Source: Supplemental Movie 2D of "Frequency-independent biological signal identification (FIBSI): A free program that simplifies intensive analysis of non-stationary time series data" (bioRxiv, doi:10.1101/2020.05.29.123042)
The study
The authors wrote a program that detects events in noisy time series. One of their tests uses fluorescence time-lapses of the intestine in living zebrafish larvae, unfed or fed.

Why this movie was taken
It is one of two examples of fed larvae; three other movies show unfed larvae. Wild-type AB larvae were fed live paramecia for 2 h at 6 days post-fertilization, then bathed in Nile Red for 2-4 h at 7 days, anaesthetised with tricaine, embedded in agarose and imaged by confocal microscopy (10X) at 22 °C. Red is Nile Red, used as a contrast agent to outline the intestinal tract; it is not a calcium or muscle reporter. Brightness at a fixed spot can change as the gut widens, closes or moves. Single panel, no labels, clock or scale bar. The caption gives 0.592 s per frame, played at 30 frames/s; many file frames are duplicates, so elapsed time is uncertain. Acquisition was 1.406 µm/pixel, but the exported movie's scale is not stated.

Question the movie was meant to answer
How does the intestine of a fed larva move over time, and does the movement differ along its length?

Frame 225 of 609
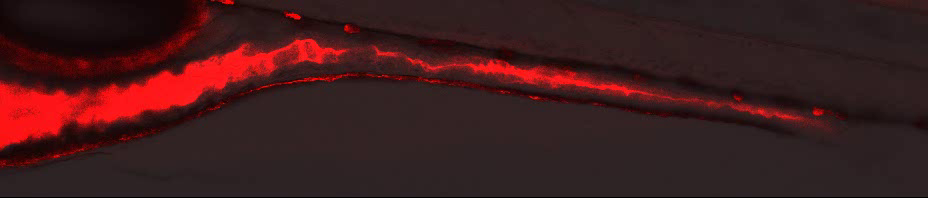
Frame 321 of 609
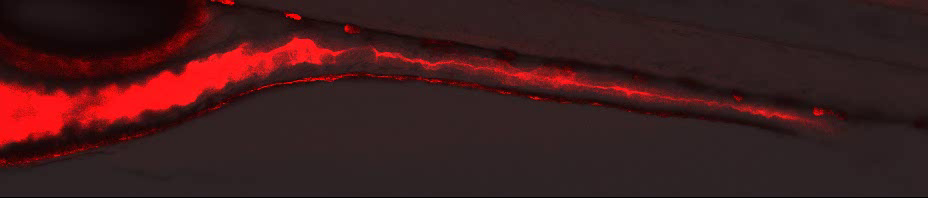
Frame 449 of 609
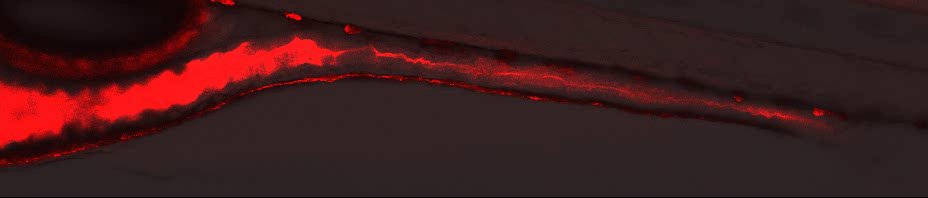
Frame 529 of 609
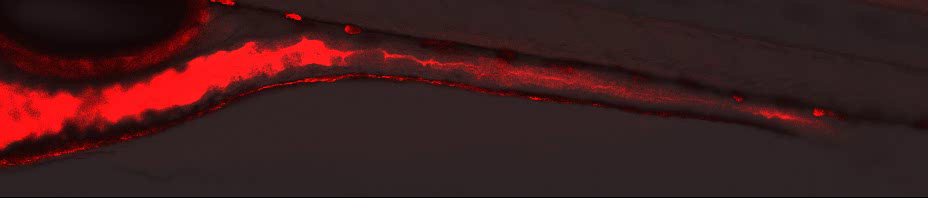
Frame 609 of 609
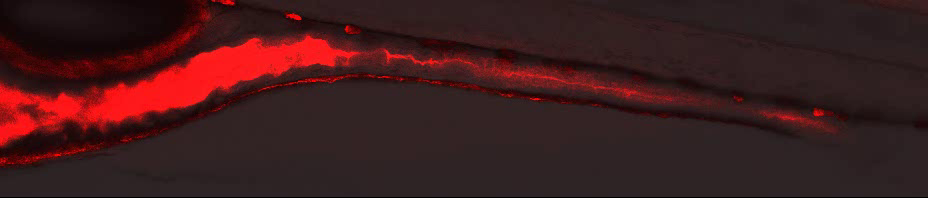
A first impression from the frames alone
Successive tailward swellings end at the same place, where a transverse dye line appears. Seen: at frames 435 and 522 a short line runs across the gut at nearly the same position, and the bulky swelling of frame 591 lies there too before it is gone by 609. The head-side edge of the broad filling sat at about this place in frames 53-105. Beyond it, the swelling leaves no matching bulge in the sampled late frames. Inference: this may be a functional or anatomical boundary where folds, wall stiffness or wave strength change, so that a bolus is dispersed into crevices instead of carried on as a plug. The notes treat the fading only as loss of content.

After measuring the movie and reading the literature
Gut boluses spread out there, but don't stop
In one fed zebrafish larva, dyed boluses often lose their compact shape in the front of the mid-intestine, but how far they hold together varies from wave to wave and the largest late bolus squirts well past the proposed boundary, so the movie does not show a fixed place where transport ends.

What cannot be tested comes first. The movie has one optical plane, saturated dye and no muscle or wall marker, so a change in folds, stiffness or muscle cannot be shown. What could be tested mostly went against the boundary.

The first reader saw late boluses finish near one place in the front mid-intestine, where a dye line crosses the gut. The line is there: a ventral spur at x about 476 px in frames 431-445 and 519-527, with the swelling of frame 591 beside it and the early filling's edge at x 470-490. But it is one of about five standing crevices, seen in many frames from the start.

End points scatter. Across 7 waves the excess dye last holds half its peak at x 581, 502, 612, 537, 452, 489 and 519; 2 of 7 are within 30 px of the line. Halving across x 480-520 occurs in 3 of 6 eligible waves, but also in 3 of 7 and 3 of 6 in the windows on either side. A broad zone is possible; a point is not shown.

The largest late bolus does not end there. Between the stills at 591 and 609 it crosses into x 545-625 at frames 595-597, a step of 1704 units against a wave-free SD of 60. Wave 6 shows a smaller one (467); wave 5 barely any (81), with its dye unrecovered.

Trailing constrictions beat all wave-free tracks at x 620-700 in 6 of 6 testable waves, though waves 5 and 6 are undetected at 530-620, so their passage there is inferred. The edge is slower at x 445-520 than beyond in 3 of 3 fits, which favours some local change.

Elsewhere, a fixed end point appears in 0 of 4 movies. In 2B 4 of 6 waves more than halve near the filling edge; in 2A and 2E one wave each does so across x 480-520; 2C fades gradually. These positions are not anatomically matched.

The simplest account is ordinary peristalsis: boluses spread forward in a gut already lined with dye, and small late ones fade sooner. The cause of spreading is untested, and the statement covers one larva.

The paper reports anterograde midgut waves and plots them (Figs 3, 4, Supplemental Figure 3), without any such end point; Supplemental Table 1 is unrelated. The nearest paper opened, PMC8821699, shows calcium waves descending from boluses. A closer same-lab follow-up could not be opened. Little is left as new.

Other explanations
1. A local functional or anatomical change at about x 460-540 that breaks up plugs without blocking the wave. For: early filling edge, a crevice, slower edge there in 3 of 3 fits, halving in 3 of 6-7 waves per window, partial likeness in 2B. Against: end points x 452-612, waves with dips beyond, largest late bolus passes, several similar crevices. About 15%.
2. Fading of small boluses by dose alone. For: the two late waves that fade (5 and 6) are weak, the strong wave 7 passes. Against: strong wave 2 also more than halves there (46 to 12). About 10% alone; it probably contributes.
3. Escape from the optical plane or shading by the dorsal pigment patch. For: single plane; wave 5 dye not recovered. Against: wave 7 dye reappears in the plane within two file frames. About 4%.
4. Drift, splice or compression artefact. Against: smooth frame differences, flat out-of-gut control at frames 515-545. Under 1%.

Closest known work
Nearest opened: PMC8821699 (passages). Larval zebrafish; calcium waves begin on the oral side of a bolus and descend, with evidence of a peristaltic reflex. Same: waves convey boluses tailward. Differs: muscle calcium, not dye; no spreading place in the passages read.
PMC11611181 (passages): at 7 dpf control mid-intestine shows anterograde propagation; folds differ by segment. Differs: no bolus break-up position.
PMC6357389 (passages): bead transit delayed at the bulb-upper intestine transition and near the anus in shank3 mutants. Differs: other places, mutants.
PMC10998401 (passages): bacteria accumulate in larval intestinal folds. Differs: mainly anterior folds, bacteria rather than dye.
PMC13248669 (passages): bacteria settle at the midgut-hindgut boundary. Differs: more posterior.
PMC10841157 (same lab, proximal midgut contractions) could not be opened.
Left as new: only a description of boluses spreading over x 460-540 in one larva.

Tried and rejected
Fixed end point: rejected (half-peak ends x 452-612 in 7 waves; 2 of 7 within 30 px of 476). Halving specific to x 480-520: not specific (3 of 6 versus 3 of 7 and 3 of 6 in neighbouring windows). Unique dye line: rejected (about five standing crevices). Whole-frame brightness change: control flat. Earlier step null contained a weak wave; replaced by a wave-free one. Wave continuity for waves 5-6 at x 530-620: test failed. Dye budget: roughly balances for wave 7, not wave 5; saturation prevents a strict one. Edge speed: slower at x 445-520 in 3 of 3 fits, few points each, so neither proof nor disproof of a boundary. Automatic swelling extents were noisy in the far gut.
Cannot be run: volume imaging, wall or muscle marker, anatomical alignment between larvae.

